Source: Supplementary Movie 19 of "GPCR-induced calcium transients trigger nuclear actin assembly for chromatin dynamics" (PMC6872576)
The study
The authors add receptor ligands or calcium-raising drugs to living mouse NIH3T3 fibroblasts, film actin in the nucleus, and test the role of INF2, a formin (a protein that helps build actin filaments).

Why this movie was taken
It is the INF2-silenced condition of a thrombin set that also has control-siRNA and rescue movies. Cells stably express nAC-GFP (gray), an actin-binding nanobody sent to the nucleus. They were transfected with AC-mCherry-NES (red), the cytoplasmic actin probe, with BFP alone, and with Alexa Fluor 647-labelled siRNA against the INF2 3'-UTR. Thrombin was 0.2 U/mL. Left panel: gray channel; right panel: gray and red merged. The BFP and siRNA labels (green and magenta in the related still figure) are not evident in the frames seen, so which cells took up siRNA cannot be told from them. Confocal; the clock runs from 00:00 to 02:35 (min:s) over 32 frames, about 5 s apart. Thrombin was probably added at time zero, as in related movies. A scale bar is drawn; its length is not given in the text available (20 µm in related movies).

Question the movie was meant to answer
What does actin in the nucleus and cytoplasm do after thrombin in cells given INF2 siRNA?

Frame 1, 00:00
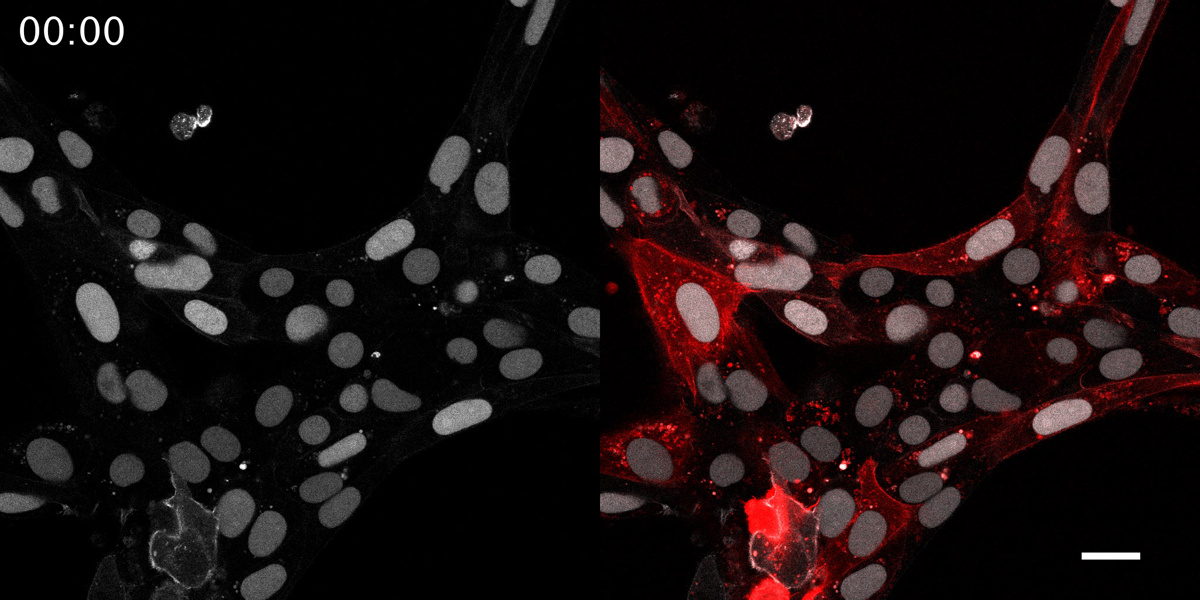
These NIH3T3 fibroblasts are at rest, with no assembled actin network detectable inside their nuclei. The nuclear probe nAC-GFP fills almost every nucleus smoothly, without filaments or a bright rim, as expected if it is unbound or on dispersed actin; it cannot exclude filaments too sparse to resolve. Faint, compact brighter patches in two of the brightest edge nuclei are probably nucleoli. In the cytoplasm, only some cells express AC-mCherry-NES strongly. It follows their margins and long processes, where cortical actin and bundles lie, and shows no continuous ring around the nuclei. The bright puncta near some nuclei are probably vesicles or probe aggregates.

From other work, thrombin cleaves protease-activated receptors, which act through Gq and phospholipase C to release calcium from the ER within seconds. Calcium signalling activates INF2, a formin on the ER and, in NIH3T3 cells, also at the inner nuclear membrane (PMC11549082), and drives a brief burst of actin assembly around and inside the nucleus. Silencing INF2 tests whether that burst needs this formin, although individual siRNA-positive cells cannot be identified here.

The fibroblasts are crowded into stretched strands, so tension may shape the elongated nuclei at their edges. One cell low in the field is unusual: nAC-GFP marks its cortex and cytoplasm, while its nucleus looks dark. It is attached and spread, so it has probably failed to import or retain the probe, perhaps after division or nuclear leakage; it cannot report nuclear actin.

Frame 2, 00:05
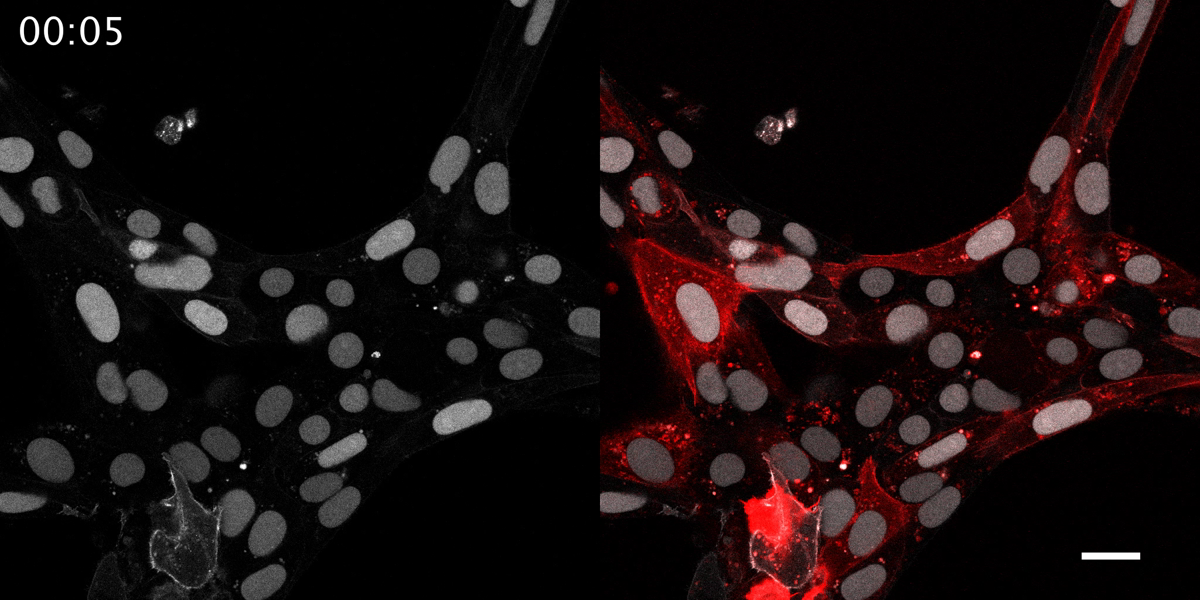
The fibroblasts show no actin response in the first 5 s. nAC-GFP still fills the nuclei evenly, with no filaments or brighter rim, and AC-mCherry-NES stays on the same cell margins, bundles and puncta without gathering around the nuclei, including in the strongly expressing spread cell. If thrombin went in at time zero, it may still be mixing and reaching its receptors, so this silence cannot yet be credited to loss of INF2. Receptor cleavage and calcium release could also be under way unseen, because neither probe reports them.

The attached cells hold their shape and position, so contraction has not visibly begun. The loose rounded bodies beside the strand have shifted, probably carried by fluid movement. The cell with cortical nAC-GFP and a dark nucleus shows a brighter, longer pointed projection and more of its cortex. Its base stays in place while several nuclear outlines alter slightly, so a small focus shift explains this better than a thrombin-driven protrusion.

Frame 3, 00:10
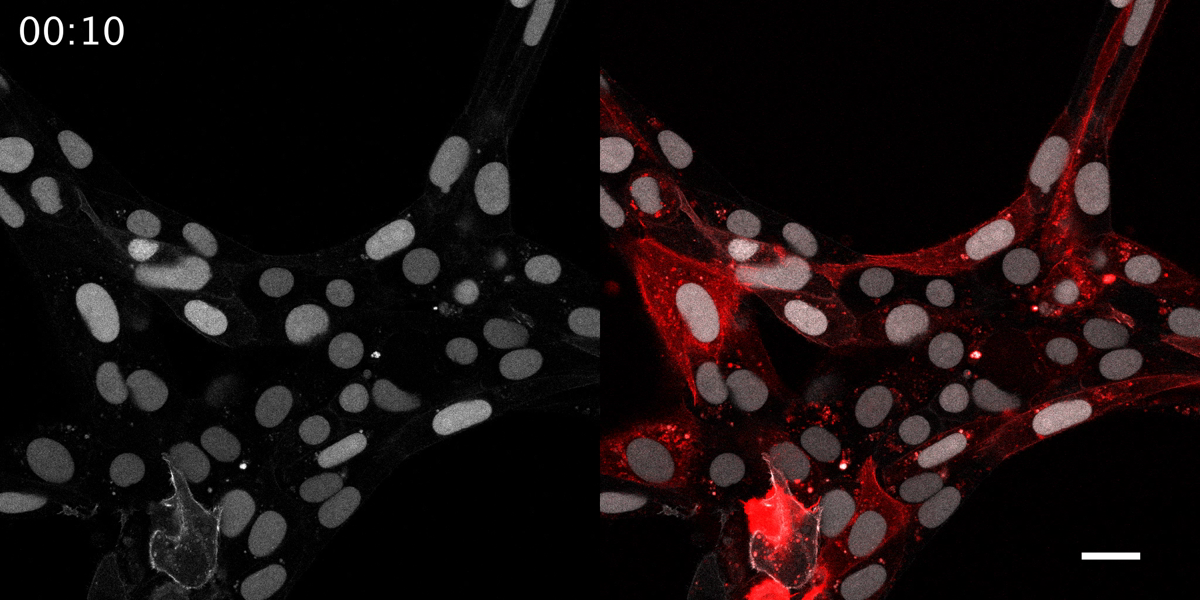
Ten seconds in, the fibroblasts still show no sign of a burst of actin around or inside the nucleus. nAC-GFP remains smooth in the nuclei, without filaments or a brighter rim, and AC-mCherry-NES forms no new perinuclear ring, even in the strongly expressing spread cell.

What changes is which cytoplasmic actin is in view. Fine bundles and short spikes along the spread cell's margin look sharper, cables in the stretched process at the strand's far end look different, and small ruffle-like patches appear beside a few cells. Because this happens in many cells at once, while some nuclear outlines also alter slightly, a small focus shift, probably toward the substrate, explains it better than new assembly, although some local ruffling is possible.

The loose bodies beside the strand have gone, probably carried off by fluid flow or lost from focus. If that flow reflects thrombin addition, receptors may only now be meeting ligand, so it is too early to credit INF2 loss.

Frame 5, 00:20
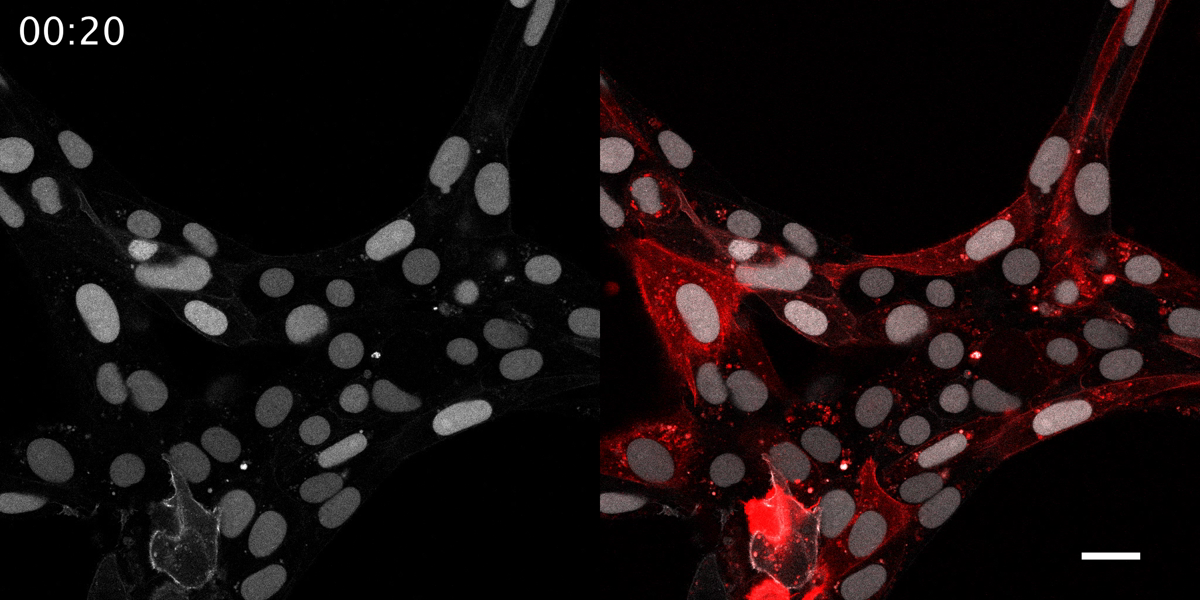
The fibroblasts still mount no detectable burst of nuclear or perinuclear actin at 20 s. nAC-GFP stays evenly spread through the nuclei, including the brightest ones where filaments should be easiest to see, and AC-mCherry-NES does not gather around them.

This silence is becoming informative. In the matched control-siRNA movie, the first nuclear filaments and a modest rise in perinuclear actin appear by 15 to 20 s, so these cultures may already be diverging. Missing INF2 would explain the absence here, but slightly later ligand arrival, or too little calcium release in this dish, could still look the same.

The cytoplasmic actin already in place persists. The stretched process keeps its cable and cortical edge, with slight differences in sharpness, and the spread cell keeps its marginal bundles and short spikes while a few puncta shift, probably vesicle movement or small focus differences. Cell margins hold their position, so Rho-driven contraction, another known thrombin response, is not yet visible either.

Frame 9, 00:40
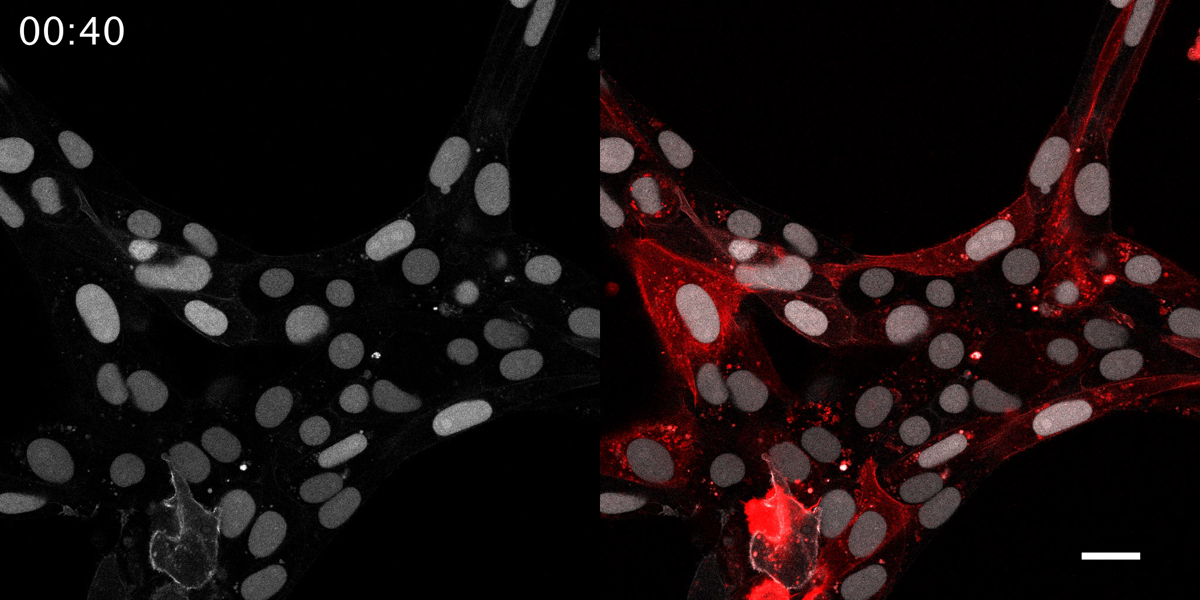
By 40 s the fibroblasts still show no burst of actin around or inside their nuclei, although in the matched control nuclear filaments are at or near their peak at 35 to 40 s, in roughly a third of nuclei. Here nAC-GFP forms no filaments or bright rim, and AC-mCherry-NES stays within a few per cent of its starting ratio between perinuclear and outer cytoplasm, even in the strongly expressing spread cell. If thrombin was present from time zero, slow delivery now explains this less well, and a missing actin-assembly step becomes more plausible. Failed calcium release would still look the same.

Two bright, elongated nuclei at the strand edges hold faint rounded patches that have been there since the start and look slightly clearer now. Their compact, fixed shape suggests nucleoli or similar compartments rather than a filament network, with slight focus drift sharpening them.

The cables and margins persist, so the cells neither contract nor lose cortical actin, which calcium-activated INF2 bursts often deplete in other cells (PMC5140269). From 30 s, the edge of a detached, rounded body appears beyond the stretched process, probably carried in by fluid.

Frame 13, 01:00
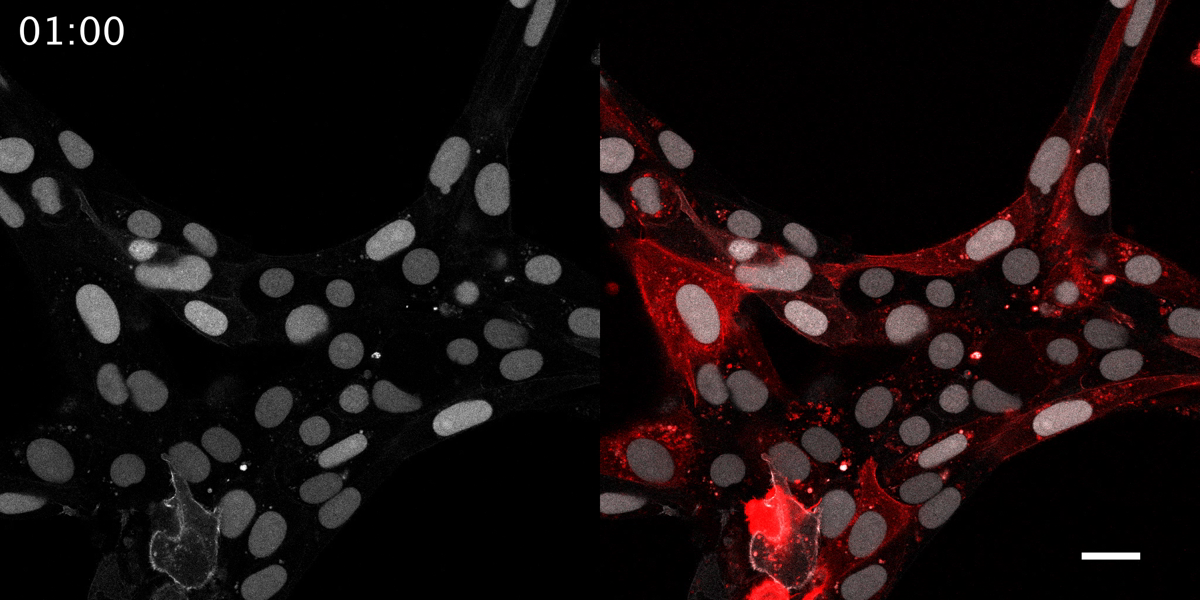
One minute in, the fibroblasts have still assembled no detectable actin network in or around their nuclei, although in the matched control the nuclear burst has been under way since about 15 s and is already past its peak. nAC-GFP stays smooth with no rim, and AC-mCherry-NES forms no perinuclear ring. At about 5 s per frame, a burst lasting tens of seconds should not have been missed.

None of the 33 nuclei measured responds. Roughly a third of nuclei do in the control, so chance alone is a poor explanation. The control shows that this thrombin dose can trigger the burst in these cells; silence here therefore fits broad loss of INF2, although weak signalling in this particular dish cannot be excluded without a calcium readout.

The rounded patches in the edge nucleus lower in the field are slightly less distinct again, favouring nucleoli moving through focus over lasting probe redistribution. In the stretched process, the cable looks broader and softer while its margin holds. Fine detail softens slightly in other cells too, so a small focus change is more likely than slackening, and no contraction is evident.

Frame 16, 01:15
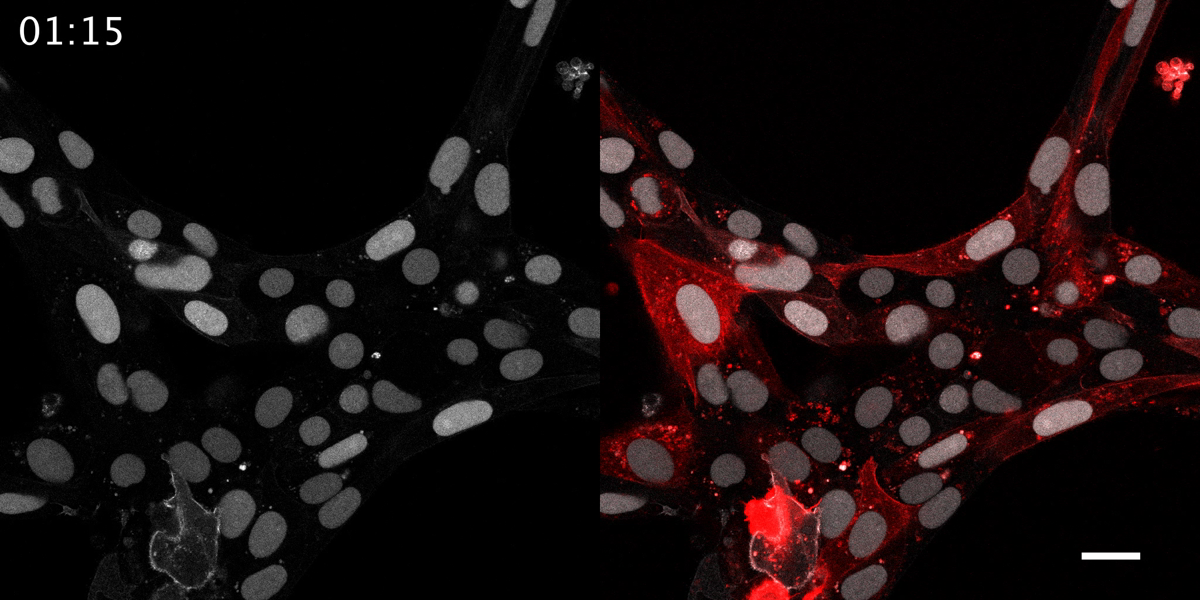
The attached fibroblasts stay unresponsive through 75 s: nAC-GFP remains smooth in their nuclei, and AC-mCherry-NES forms no perinuclear ring. A delayed burst of the usual kind is becoming less likely, though this still cannot separate loss of INF2 from weak thrombin signalling in this dish.

The most obvious movement is a cluster of rounded blebs, probably the remains of a dying or dead cell. Its edge had hovered at the border of the field since about 30 s; in the last 15 s it moves in as a unit beside the stretched process, so fluid carries it into view and the process did not produce it. AC-mCherry-NES outlines many of its blebs, consistent with cortical actin or trapped probe beneath their membranes. nAC-GFP signal there too suggests that its nuclear and cytoplasmic contents have mixed, so it says nothing about regulated nuclear actin. On the far side of the strand, below the spread cell, a second loose body comes into focus, with nAC-GFP around a dark, vacuole-like interior.

The process keeps its cable and margin, without visible contraction or further softening. Fine detail in the cells across the field has softened slightly over the same interval, so focus rather than slackening of one cable explains its look.

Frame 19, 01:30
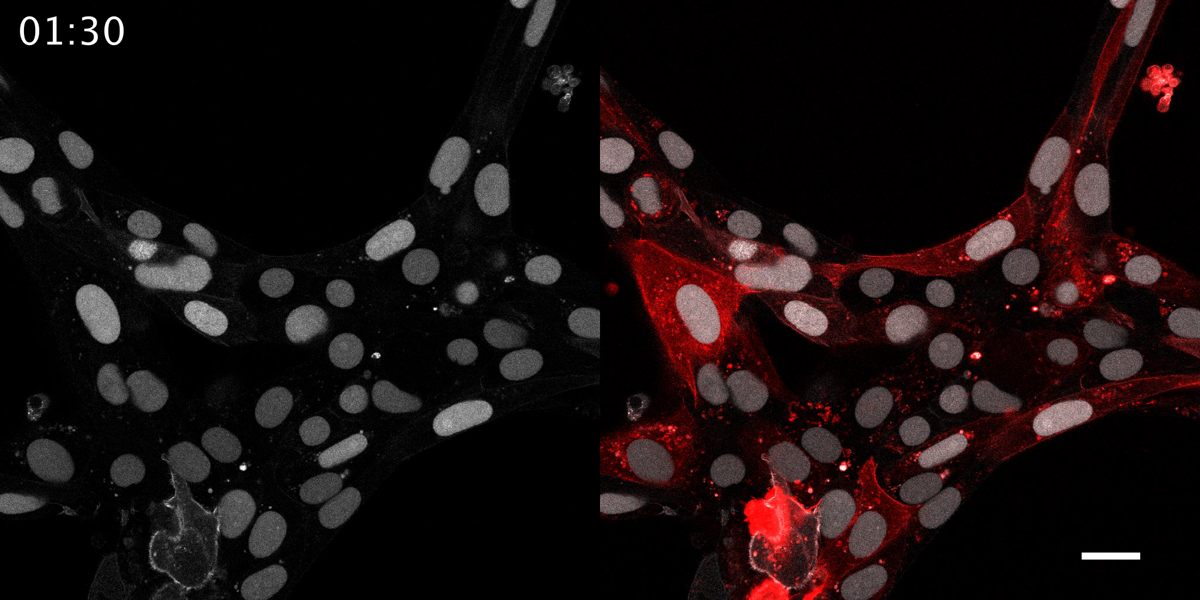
The attached fibroblasts remain without a detectable actin response at 90 s. nAC-GFP stays even in their nuclei, including the brightest, and AC-mCherry-NES forms no perinuclear ring. In other cells, the INF2-driven burst would usually be subsiding by now, so the transient has probably been missed out rather than delayed. That fits INF2 loss, but weak thrombin signalling remains possible.

The blebbed remains keep drifting toward the stretched process, more slowly as the interval proceeds. A small loose body on the far side of the strand shifts in the same direction while attached cells stay put, supporting passive carriage by fluid. The cluster's lower blebs come into fuller view, probably because it turns or settles through focus, so new blebbing need not be invoked.

One nucleus at the base of the process has a small nAC-GFP-filled bulge at its pole. It was already there and holds its shape, so it is probably a pre-existing nuclear bleb. The cables and margins nearby also hold, showing no visible contraction.

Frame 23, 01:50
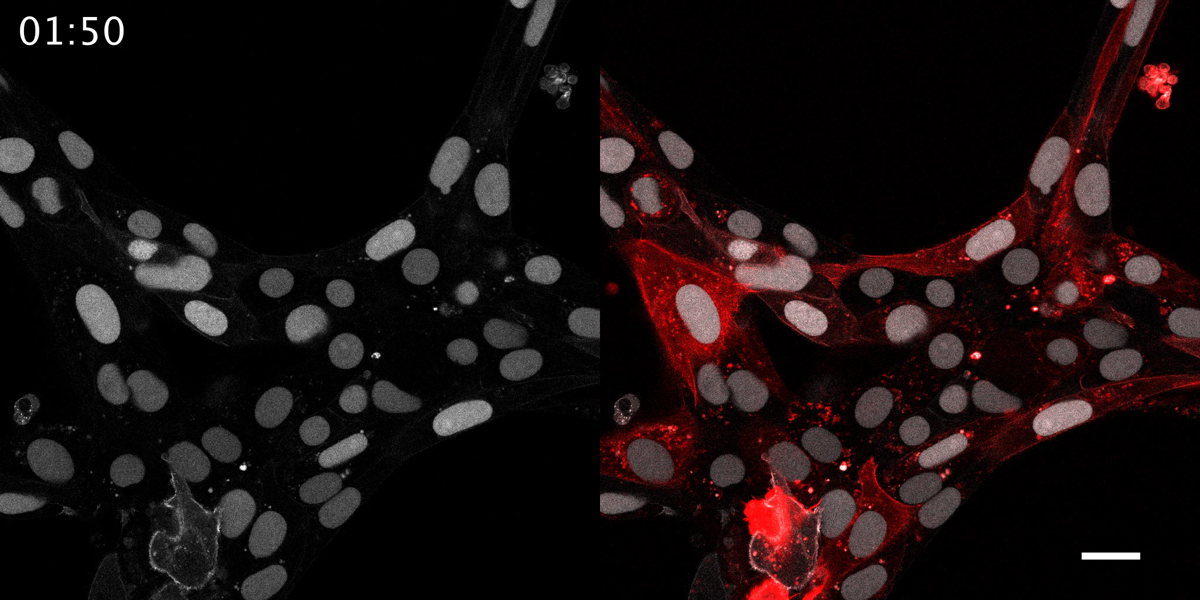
The attached fibroblasts stay actin-quiet through 110 s. nAC-GFP forms no filaments or rim in any nucleus, and AC-mCherry-NES no perinuclear ring. The faint rounded patches in the bright edge nuclei remain compact and do not grow into a network, which still fits nucleoli seen at varying focus. This extends the absence of the usual transient without saying whether INF2 loss or weak thrombin signalling explains it.

The actin already built is stable. The stretched process keeps its cable and margin, the curved cell beside it keeps its edge spikes, and the nuclear bleb at the process base holds its shape. Silencing has therefore not visibly destabilised existing cortex or bundles, and Rho-driven contraction is still not apparent.

The blebbed remains barely advance now, and their blebs shift slightly against one another, probably by turning. The loose body across the strand travels farther in the same direction, so the cluster may be settling or lightly caught while fluid still carries freer debris.

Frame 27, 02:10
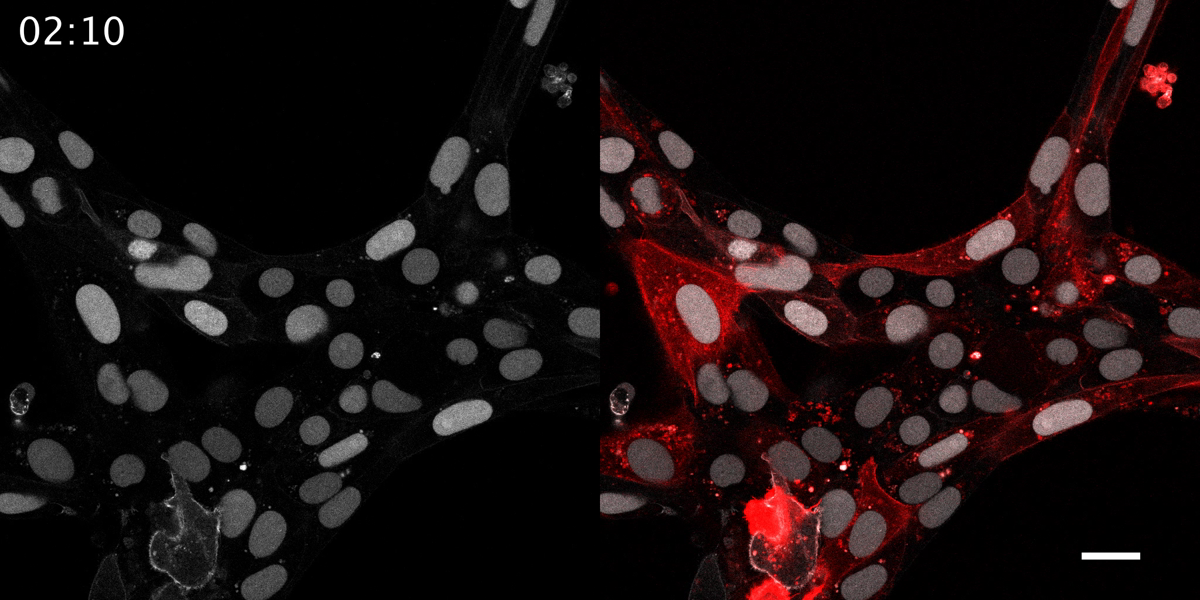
The attached fibroblasts still assemble no detectable actin network in or around their nuclei at 130 s. nAC-GFP stays smooth, and AC-mCherry-NES forms no perinuclear ring, even in the spread cell where it would be easiest to see. In other cells, the calcium-triggered INF2 burst is usually over by this time, so this interval mainly argues against a late response; it cannot decide between INF2 loss and weak thrombin signalling.

Actin already in place persists: the spread cell keeps its edge spikes and the stretched process its cable, with no visible contraction. The cytoplasmic puncta move little, giving no sign of large-scale organelle rearrangement.

The clear movement is in the small loose body outside the spread cell, which drifts alongside it and turns. It carries nAC-GFP around a dark, vacuole-like interior but little AC-mCherry-NES, so it is probably a remnant of a poorly transfected dead cell, carried by fluid. The blebbed remains across the field have almost stopped, supporting settling or light attachment.

